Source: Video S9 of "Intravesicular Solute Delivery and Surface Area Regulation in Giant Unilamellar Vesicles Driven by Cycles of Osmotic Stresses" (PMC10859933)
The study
The authors expose synthetic, protein-free giant vesicles (no cells) to cycles of osmotic stress and follow their membranes by spinning-disk confocal fluorescence microscopy. Vesicles are filled with 100 mM sucrose. Step 1 raises the outside glucose to 140 mM (hypertonic); Step 2 dilutes it to about 60 mM (hypotonic).

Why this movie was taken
To follow a vesicle of mixed composition (32% POPC, 32% cholesterol, 32% sphingomyelin) through the cycle. The text puts time zero at the start of Step 2, although the related figure legend says hypertonic stress. Red is Rho-DOPE, a lipid dye favouring the liquid-disordered phase; blue is NBD-PE, favouring the liquid-ordered phase. Left: both colours merged; right: red alone. The paper calls the small spheres inside a vesicle after Step 1 buds. Printed clock 00:00 to 08:59, apparently min:s. Scale bar 10 µm in the related figure; not confirmed for the movie.

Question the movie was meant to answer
Does the distribution of the two lipid dyes in the outer and inner membranes change during the osmotic treatment, and if so where and when?

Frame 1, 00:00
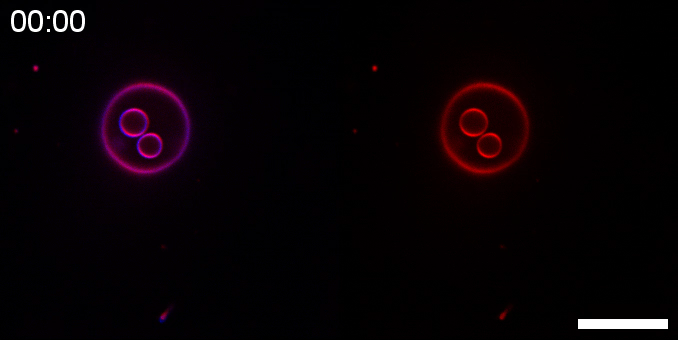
The system is a protein-free giant vesicle, a closed lipid bilayer enclosing sucrose solution, with two smaller membrane spheres inside it. Water crosses the bilayer far faster than sugar, so hypertonic glucose draws water out and leaves more membrane than the reduced volume needs. In this study the surplus is stored as inward buds, which would enclose outside solution. Dilution should drive water back in and raise membrane tension, testing whether the outer membrane can recover that stored area or must stretch and rupture.

POPC, cholesterol and sphingomyelin can separate into liquid-disordered and liquid-ordered phases. Rho-DOPE and NBD-PE therefore test whether lipids sort between outer and bud membranes during the cycle.

The vesicle now looks like the product of Step 1: a round, smooth outer membrane, about 10 µm across if the bar is 10 µm, holding two spherical buds of roughly 3 µm. Both dyes label all three membranes, and Rho-DOPE forms continuous rings, so I see no clear large-scale phase separation. NBD-PE is displaced toward the same side of both buds, more likely channel offset or movement between exposures than domains. Whether thin necks still join the buds to the outer membrane cannot be judged from this plane.

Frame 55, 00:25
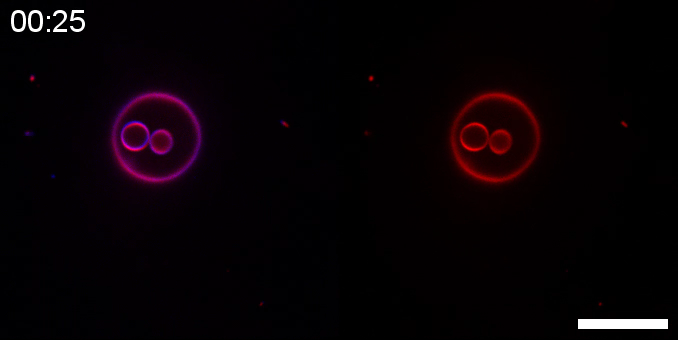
The vesicle shows no measurable osmotic response yet. Its outer membrane keeps the same diameter and both buds keep their size, so little net water has entered and no stored membrane has visibly been recovered. Either the diluted medium has not fully reached it, or swelling is still too small to see.

The buds, however, move: they stay close together while the pair swings by roughly 45° inside the lumen, probably through thermal motion and residual flow. Such freedom fits detached spheres or long, flexible necks; it argues against short, rigid attachments. By 00:25 the smaller bud looks softer and partly filled, most simply because it has drifted out of focus.

The NBD-PE displacement around the buds disappears, reverses and changes direction within seconds. This corrects my first note: bud movement between exposures explains it better than a fixed channel offset, and it is not evidence of domains. Both dyes still label all three membranes, with no clear lipid sorting.

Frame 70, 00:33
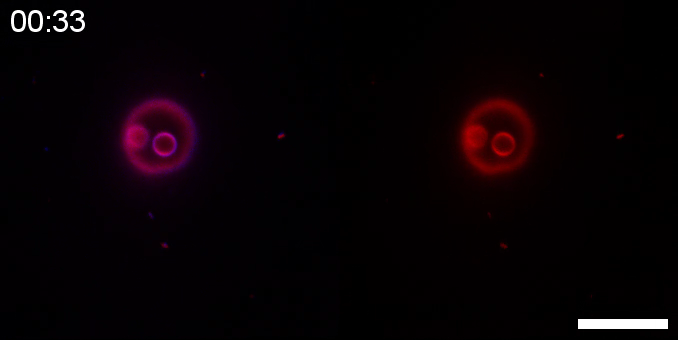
The vesicle probably has not shrunk. Its outer membrane crosses the image plane in a smaller circle, about 13% narrower by 00:27 and slightly narrower still by 00:33, but the broad, soft rim suggests that the plane now cuts a sloping part of the sphere away from its equator. True shrinkage would need the lumen to lose roughly a third of its water within two seconds, the opposite of what dilution should cause, with no new buds or folds to take up the surplus membrane. Any real osmotic swelling is therefore hidden for now.

The buds sit at different heights: the previously blurred one is now a sharp ring, supporting the defocus explanation, while its neighbour becomes filled as it is cut near its cap. They also separate slightly, so they do not look firmly joined.

Rho-DOPE's brightness across the filled bud most likely reflects this grazing cut rather than enrichment; both dyes still mark every membrane, with no clear sorting.

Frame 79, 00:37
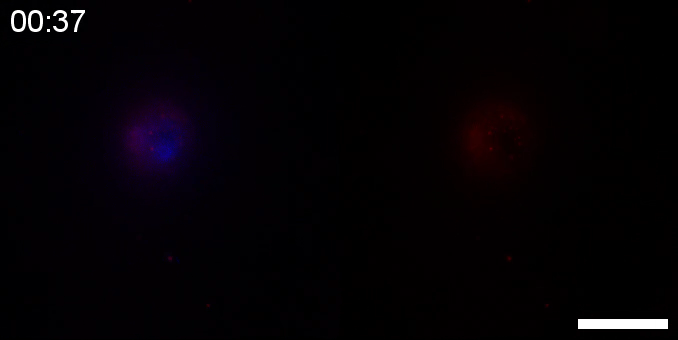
The vesicle has most likely lost much of its Rho-DOPE fluorescence to bleaching as it left the focal plane, rather than burst. Until 00:35 its outer membrane keeps nearly the same apparent size, one bud stays a sharp ring and the other lies against the outer rim, so neither swelling nor bud recovery is visible. Within two seconds every ring is lost, but a glow of similar width stays in place, with no fragments or escaping buds.

The dyes then move in opposite directions: total Rho-DOPE signal falls by about 60%, while NBD-PE rises by roughly a quarter. Defocus should dim both. Rhodamine bleaching would explain the split, because NBD no longer loses energy to rhodamine by FRET. The brightest NBD-PE patch lies where the sharp bud was, exactly where Rho-DOPE is darkest, so that bud has probably been bleached most; a liquid-ordered domain there is less likely.

Several small Rho-DOPE dots now show on the membrane around the dark patch. They may be attached vesicles or tiny disordered domains; the plane has moved, so I cannot say they are new.

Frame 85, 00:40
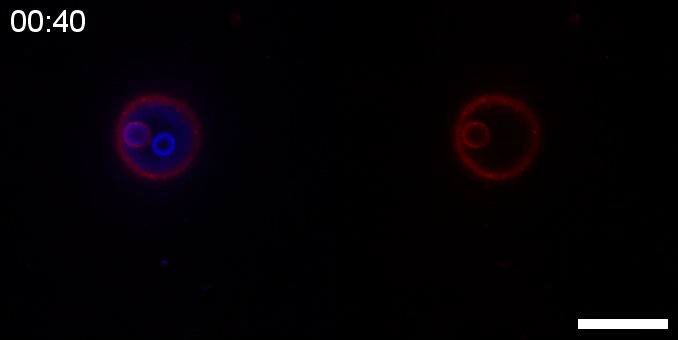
The vesicle did not burst: by 00:40 its outer membrane is again a complete sphere, about 9 µm across if the bar is 10 µm, with both buds inside. It has not measurably swollen and no bud has been recovered, so any water entry is still too small to see.

One bud now forms a sharp NBD-PE ring with no visible Rho-DOPE, in the position of the dark patch at 00:37. This strengthens the bleaching reading, since lipid sorting would require a whole bud to lose one dye within two seconds. The loss is not confined to that bud: the outer membrane and the other bud are also dimmer in Rho-DOPE than at 00:25, as expected if the bleaching light spread beyond its target.

Elsewhere the dyes were captured at slightly different heights: Rho-DOPE outlines the outer membrane and the other bud as rings, while NBD-PE fills them as grazing cuts would. A few Rho-DOPE dots sit on the outer rim, where I saw almost none before the bleach.

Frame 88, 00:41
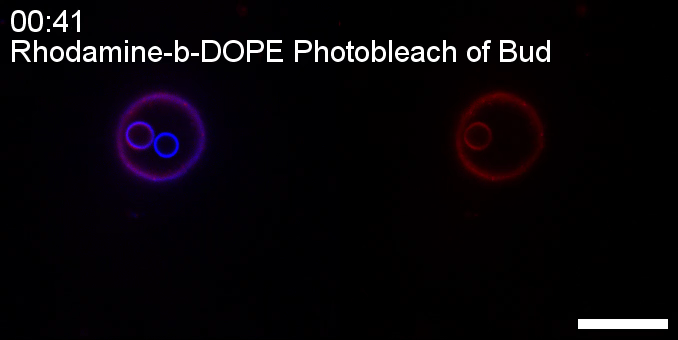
The bud has lost its Rho-DOPE signal because the dye was deliberately photobleached, as the caption now states; the pulse itself fell between 00:35 and 00:37. At shared focus that bud is a sharp NBD-PE ring with Rho-DOPE below a tenth of its neighbour's. The bleached lipids remain in the membrane, only dark. The pulse was not selective: the outer membrane keeps both dyes but has lost about half its Rho-DOPE since 00:25.

This is therefore probably the photobleaching movie, testing whether the bud is still connected to the outer membrane. Lipids diffusing through an open neck would restore Rho-DOPE; a detached bud should stay dark, since phospholipids barely cross water. No return is visible yet, but a few seconds is too short to exclude a narrow neck.

The bleached bud's NBD-PE ring outshines its neighbour's, probably because NBD no longer loses energy to rhodamine by FRET. Three or so small Rho-DOPE spots mark the outer rim, which was smooth before the pulse. The outer membrane has not swollen, so dilution may not be under way.

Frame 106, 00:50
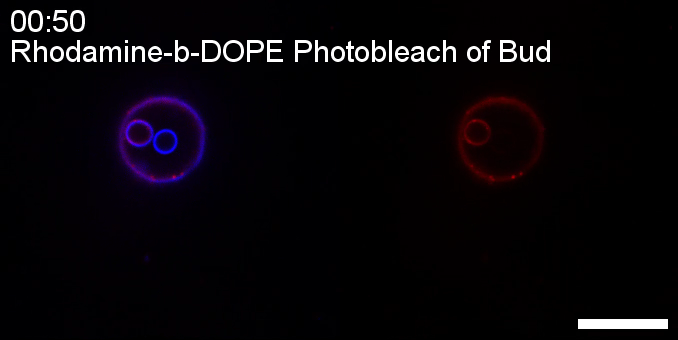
The bleached bud behaves as if its membrane were nearly cut off from the outer membrane. Some thirteen seconds after the pulse it shows only a trace of Rho-DOPE, about a tenth of its neighbour's at most, although its NBD-PE ring stays sharp, so defocus does not explain the darkness. For a bud this size, lipids diffusing at about 1–2 µm²/s should begin refilling it through an open neck within roughly 10–20 s. A wide, short neck is becoming unlikely, but a thin or long one would refill it more slowly, and the trace may be the start of that.

The two buds come into apparent contact and part slightly without obvious dye transfer, so their membranes are probably not joined.

Rho-DOPE spots multiply along the outer membrane, from three or four at 00:41 to six or seven by 00:50, and change places. The rim was almost spot-free before the pulse, so small disordered domains triggered by the light now look more likely than adhering vesicles, though neither is proven. The outer membrane has not swollen.

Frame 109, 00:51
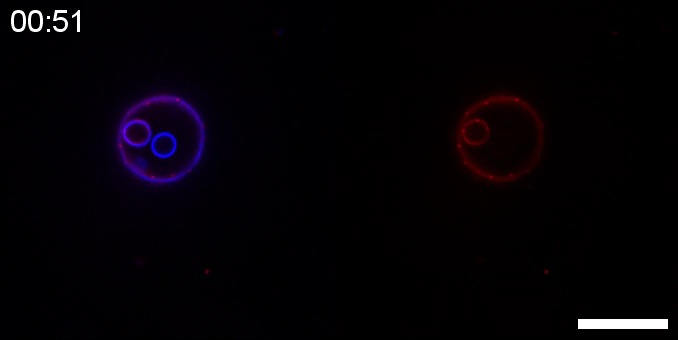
The bleached bud is still almost isolated: one second on, it keeps only a trace of Rho-DOPE, under a tenth of its neighbour's, while its NBD-PE ring stays sharp. This adds little to the case for detachment, because one second is short compared with refilling through a thin neck. The buds shift and part slightly, again as separate bodies. The outer membrane keeps its diameter, so there is no sign of water entry.

Rho-DOPE spots now also mark the upper and left parts of the outer membrane. Domains or attached vesicles could hardly diffuse several micrometres from the lower rim in a second, so these are probably other spots coming into the plane. Similar specks drift in the surrounding medium, so adhering vesicles remain possible, but the rim carried almost no spots before the bleach, which favours domains forming in the membrane.

A faint NBD-PE patch lies in the lower lumen, with no clear Rho-DOPE counterpart. A weaker haze has been there since 00:00, so it is probably a third membrane out of focus rather than a new one.

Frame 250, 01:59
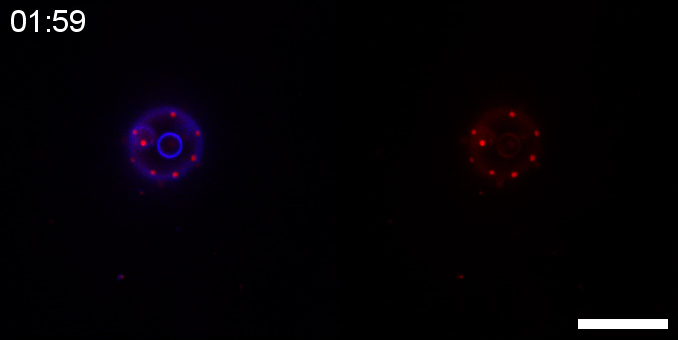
The outer membrane is probably sorting its lipids. Rho-DOPE gathers into brighter spots around the rim, while its continuous outline weakens and NBD-PE remains continuous. By 01:47, at the same rim sharpness as before the bleach, the outline has lost about two thirds of its original Rho-DOPE while NBD-PE is brighter. One bud keeps a clear Rho-DOPE ring, so general bleaching is not enough. Small liquid-disordered domains merging in a more ordered background would explain this, though some spots protrude and similar specks float outside. Light-driven lipid oxidation after the pulse could trigger such separation; peroxidation is known to promote phase separation in cell-derived vesicles (PMC10797634). Tension is the alternative.

The bleached bud is slowly regaining Rho-DOPE. Its ring becomes plain by 01:01, climbs for about half a minute and by 01:30 reaches nearly half its neighbour's level, then levels off. A wide neck would be faster and a fully detached bud should stay dark, so a thin connection is plausible; return of rhodamine from a reversible dark state could look similar.

The faint patch at 00:51 was another bud, and more small NBD-PE spheres come into focus. The outer outline widens, then narrows with focus, so swelling remains unproven.

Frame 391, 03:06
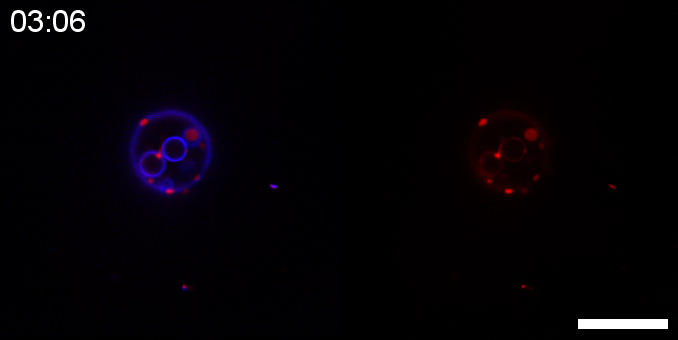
The membranes continue to separate into lipid phases, and the Rho-DOPE-rich regions are coarsening. The many dots on the outer membrane at 01:59 give way to fewer, larger patches by 03:06, some stretched along the membrane. Liquid-disordered domains that merge to shorten their costly boundary would do this, which strengthens the domain reading, although focus changes which patches are visible.

The inner membranes also sort: at 02:33 one bud carries a Rho-DOPE cap, and by 02:55 a rounded patch there suggests a domain seen face-on. The unbleached neighbour keeps a bright Rho-DOPE spot while the rest of its ring dims.

From about 02:40 a thin, curved Rho-DOPE strand, without visible NBD-PE, extends from this spot. It is probably a tubule of softer, disordered membrane, so the neighbour may be tethered rather than free, as I earlier suggested. Its far end is unclear. The bleached bud keeps the Rho-DOPE it regained, and between the neighbour's bright spots the two rings now look similar. That fits slow lipid exchange, but the neighbour's ring has itself lost dye to its domain, so the match is not proof. The vesicle has not clearly swollen.

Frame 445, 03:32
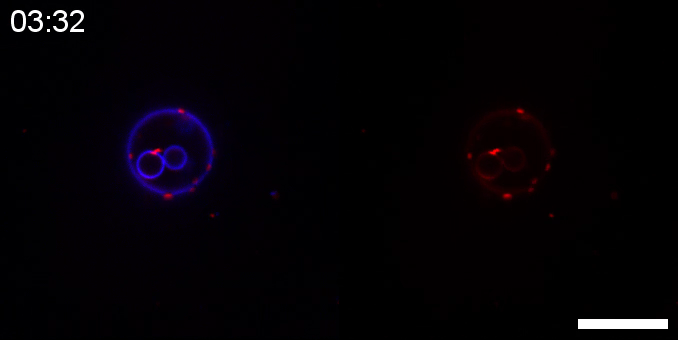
The phase-separated state is now holding rather than visibly coarsening. The outer membrane keeps a continuous NBD-PE outline with several separate Rho-DOPE patches, about as many at 03:32 as at 03:06. This tempers my last note: merging seems to have slowed, and some of the earlier fall in number may have been focus. In other vesicles, domains that bulge resist merging; the lowest patch, which persists and sits slightly proud of the outline, could be one.

The Rho-DOPE strand on the unbleached neighbour looks short and flexible: it is compact by 03:15, stretched by 03:23 and bent over the bud by 03:32. Here it does not reach the outer membrane, which weakens the tether idea, though it may leave the plane.

Both main buds now have similarly faint Rho-DOPE rings, so bleached and unbleached membranes are harder to compare. The outer outline widens by about 8% while its rim sharpens and the bleached bud's ring shrinks, which fits refocusing better than swelling.

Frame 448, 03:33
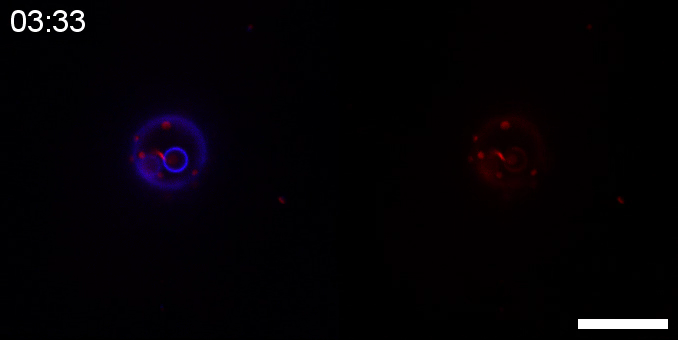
The vesicle probably kept its volume, and the plane now cuts its outer membrane about 2.5 µm from the equator. The outline narrows by about 15% and its rim turns broad and soft; true shrinkage would cost the lumen nearly 40% of its water within a second. The two buds occupy different heights: the bleached bud is now a sharp NBD-PE ring, while its neighbour fades to a grazing patch.

Rho-DOPE patches on the sloping outer membrane appear as several separate round spots. This fits fluid liquid-disordered domains seen more nearly face-on, although small attached vesicles would look similar. A dimmer Rho-DOPE disc inside the bleached bud's ring may be a domain on its cap, a patch on the outer membrane beyond it, or an enclosed vesicle.

The strand now reaches the bleached bud's edge. It could bridge the two buds, but may only cross in projection. The bud's Rho-DOPE ring does not jump as the strand touches it, and its slow return was complete long before, so this contact cannot be what refilled it.

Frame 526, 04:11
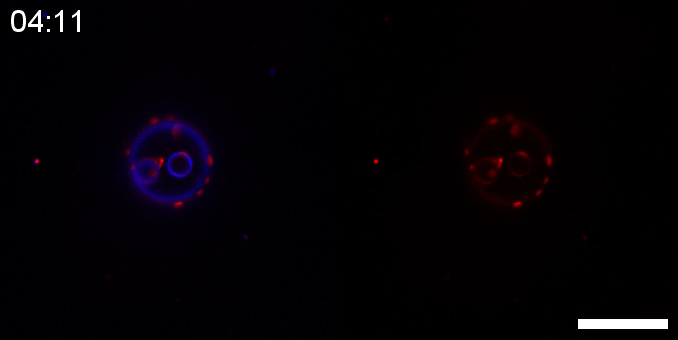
The vesicle stays phase-separated without clear osmotic swelling. Its outer membrane widens to about 9 µm by 04:05, but the rim sharpens as well, so the plane is returning toward the equator. This matches the diameter at 00:40. The outer membrane keeps several separate Rho-DOPE patches on a continuous NBD-PE outline, with no clear further merging. Some protrude, which fits bulged domains but could be a slight height difference between channels.

The bleached bud has probably sorted its own lipids: the dim Rho-DOPE disc inside its ring gives way to a bright arc on its upper edge by 04:05, as if a domain had rotated or diffused from face-on to edge-on. The arc is many times brighter than anything on this bud at 00:41, while the rest of its ring is also brighter than then. Concentrating the little dye left by the pulse can hardly account for both, so the bud has regained fluorescence, by slow exchange or dye recovery. The neighbour also carries a Rho-DOPE patch.

The strand stretches to a free-looking hook at 03:52, then shortens, always staying by the neighbour even as the buds part. I therefore now doubt that it bridges them; a flexible tubule changing orientation seems likelier.

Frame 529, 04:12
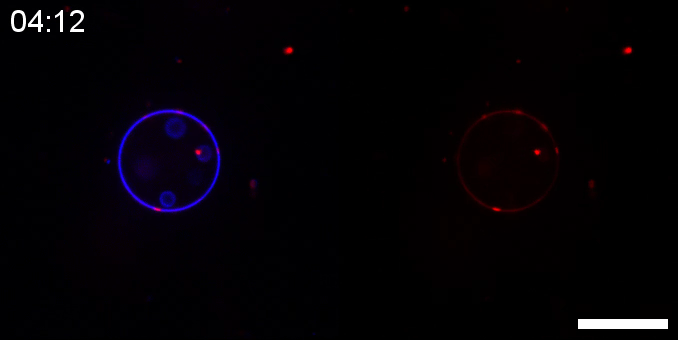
The vesicle almost certainly did not swell in this second; the focal plane has reached its equator. The outer membrane goes from a broad, soft rim about 9 µm wide to a thin, sharp circle about 11 µm wide. Real growth would demand over 60% more membrane, more than the two main buds could supply, and would double the volume. This corrects my 04:11 note: the 9 µm outline there was still a cut well off the equator.

The main buds are now at most dim hazes, out of the plane. Three smaller NBD-PE spheres come into view at this height, so they were probably present all along, not newly formed. They show little Rho-DOPE, except for one bright spot beside one sphere, perhaps a disordered-phase domain or attached tubule.

On the outer membrane, four or five short Rho-DOPE patches lie flush within the continuous NBD-PE line. This favours domains over attached vesicles, and suggests the earlier protrusion came partly from the slanted cut.

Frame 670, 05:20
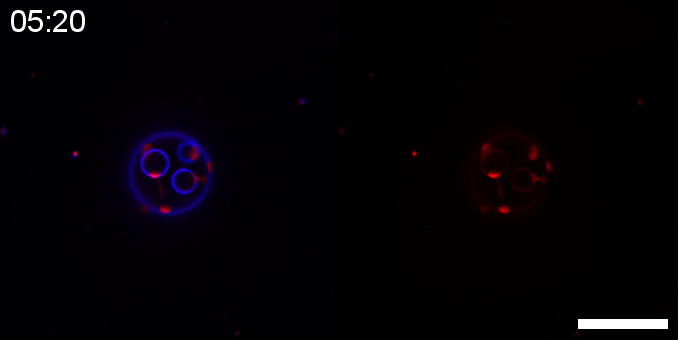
The inner membranes have now sorted their lipids much as the outer one has. Each of the three clearest spheres carries one Rho-DOPE patch on an NBD-PE ring by 05:20, so the spheres I described at 04:12 as poor in Rho-DOPE were probably cut away from their domains. A single patch suits small spheres, where disordered domains meet and merge quickly; the outer membrane still holds several.

The strand rises from the largest bud's Rho-DOPE patch, seen face-on at 04:57 and as a lower cap by 05:20. This supports a tubule of disordered lipid, which usually bends more easily than ordered membrane. Its tip nears the outer membrane at 04:35 but is hooked inside the lumen by 04:45, so I see no lasting tether there.

Focus was lost for only a few seconds around 04:12, and both main buds return in the same places: the larger, with the strand, is the unbleached neighbour, and the next is the bleached bud. The bleached bud carries a clear Rho-DOPE arc from 04:21 and, by 05:18, a second, shorter strand that points from that arc toward the outer membrane. It may be a thin tether through which its dye returned.

The outer outline narrows as its rim softens, indicating another off-equator cut; the buds persist without clear recovery.

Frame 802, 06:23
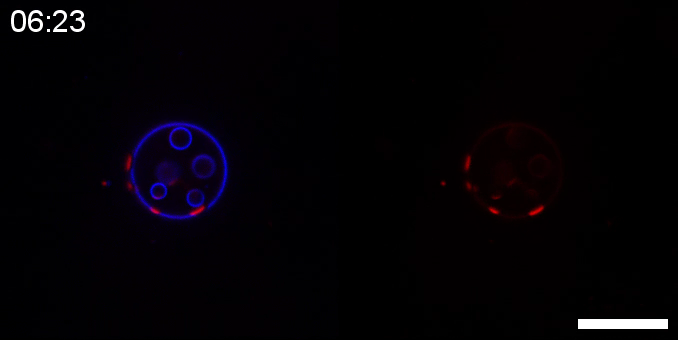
The vesicle remains phase-separated and shows no clear osmotic swelling. Its outer membrane widens to about 10.5 µm by 06:23 as its rim sharpens, returning close to the roughly 11 µm equator at 04:12. Five inner spheres persist, one only as a haze, so none of the stored area has clearly been recovered; newly visible ones probably came into focus.

The bleached bud now appears tethered to the outer membrane. Its short Rho-DOPE strand returns at 05:24, and between 05:36 and 05:45 it links the patch on the bud to Rho-DOPE lying against the outer membrane. A thin, disordered-lipid neck there would explain why the bud's dye came back slowly after bleaching, although overlap in projection remains possible. By 05:51 only an arc is in plane. The largest bud's strand stays rooted in its own patch while its free part straightens, bends and curls.

The outer membrane still shows three or four Rho-DOPE patches at its equator, so merging is slow. Some appear to protrude, but an outside particle shows the same dye displacement; movement between exposures therefore weakens my 03:32 bulging idea. NBD-PE seems interrupted beside the lowest patch, possibly reflecting exclusion from that domain or FRET to rhodamine.

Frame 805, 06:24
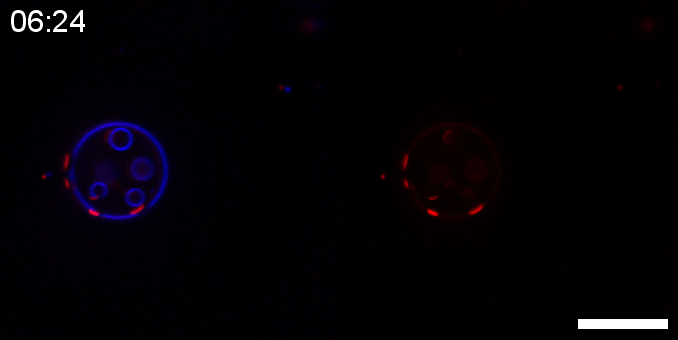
The vesicle did not visibly respond osmotically in this second. It shifted sideways by roughly 6.5 µm with its buds and a nearby outside particle, so the field or surrounding fluid probably moved. The outer membrane stays about 10.5 µm wide, and all five buds keep their arrangement.

The four Rho-DOPE patches on the outer membrane survive the jump without merging, as slowly evolving disordered domains would. Rho-DOPE is displaced similarly from NBD-PE on the rim and on two outside particles, which further weakens the bulging idea. Allowing for that displacement, the NBD-PE gap by the lowest patches coincides with one patch, supporting exclusion from the disordered domain, although FRET to rhodamine could still contribute.

The small lower bud shows the same pattern: a Rho-DOPE arc beside a break in its NBD-PE ring. The top bud now shows a faint Rho-DOPE arc, probably a domain rotated into the plane. Two central buds fade or fill in, consistent with grazing or defocused cuts.

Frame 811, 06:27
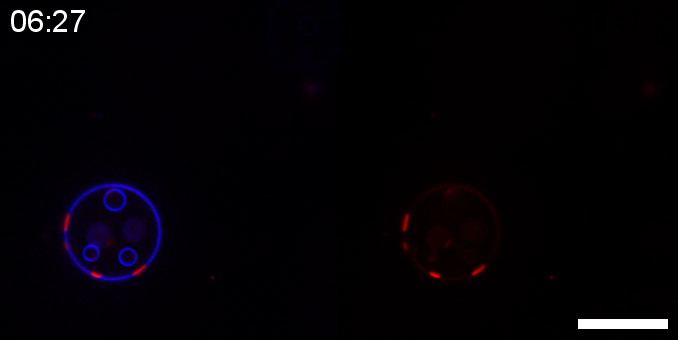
The phase-separated membrane keeps its area and pattern; no osmotic response is visible. The outer membrane stays about 10.5 µm wide with all five buds inside. It shifts by about 7 µm together with a hazy outside body, most likely because the field was moved.

With the vesicle steadier, the dyes align: by 06:26 the Rho-DOPE patches lie flush in the outer outline, so I drop the bulging idea from 03:32. Each of the three brightest patches fills a stretch where NBD-PE is weak. This pattern, now seen at several domains, strengthens exclusion of NBD-PE from the disordered phase, though FRET to rhodamine would dim it in the same places.

The small lower bud loses its Rho-DOPE arc by 06:27 as its NBD-PE ring closes. Its domain has probably rotated out of the plane, since remixing in three seconds is unlikely while the outer domains persist. The fourth, dimming outer patch may likewise be leaving the plane.

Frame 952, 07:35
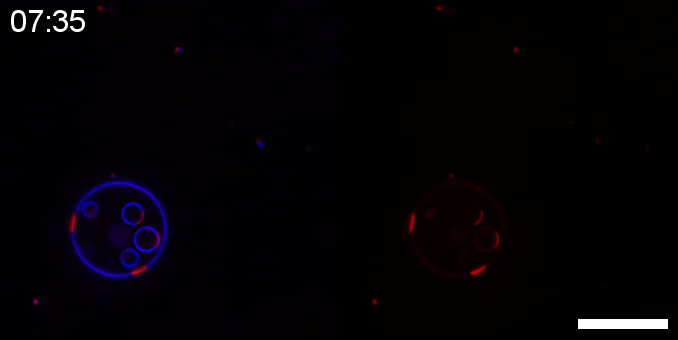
The vesicle still stores its surplus membrane internally and has not clearly swollen: the outer membrane returns to about 10.5 µm at sharp focus by 07:35, after a narrower, softer off-equator cut at 06:50. At least six inner spheres are now visible, two only as hazes, so my earlier count of five was probably too low because of focus. None has clearly been recovered.

The lipid phases stay separate and mobile. One bud shows a Rho-DOPE cap at 07:00, a face-on patch at 07:12, only a faint trace at 07:23 and an arc on another side by 07:35. Rotation of the bud or diffusion of one persistent domain explains this better than repeated remixing. The equator now holds two bright outer patches rather than four, but neither has lengthened, so departure from the plane is likelier than merging.

At 06:50 the strand again springs from the largest bud's Rho-DOPE patch, supporting a disordered-phase tubule. Its far end fades near a dim body, so attachment there remains unproven.

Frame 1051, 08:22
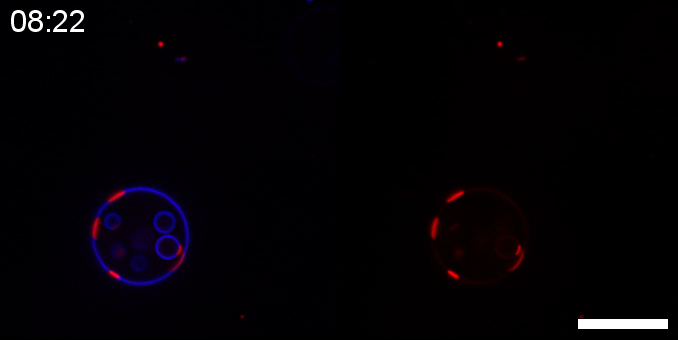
Two lipid domains on the outer membrane merge. Two Rho-DOPE patches lie close together on the lower right rim until 07:59; at 08:00, within about 1.5 s, a single one spans the stretch, about 3.2 µm long where the two measured about 1.5 and 1.9 µm. By about 08:13 it has shortened to 2.4 µm, as two round domains pooling their area would after rounding up, though tilting out of the plane could also shorten it. Liquid domains fuse this way to shorten their costly boundary, and coalescence is also seen in other osmotically stressed vesicles (PMC4197780). So my 06:23 view of slow merging holds, but merging has not stopped. Four patches now mark the equator.

At least six buds persist, and the outer membrane stays at 10.4–10.7 µm after a softer, narrower off-equator cut at 07:50. That cut turns the central haze into a large sharp ring, confirming a bud at another height. After eight minutes, water should have equilibrated if dilution reached the vesicle; missing dilution would look identical to a taut membrane that cannot swell.

The bleached bud lies against this same stretch of rim. Its Rho-DOPE patch meets the outer patch at 07:50 and faces it again from 08:06, as a lasting tether between the two domains would favour, but a neck is not resolved.

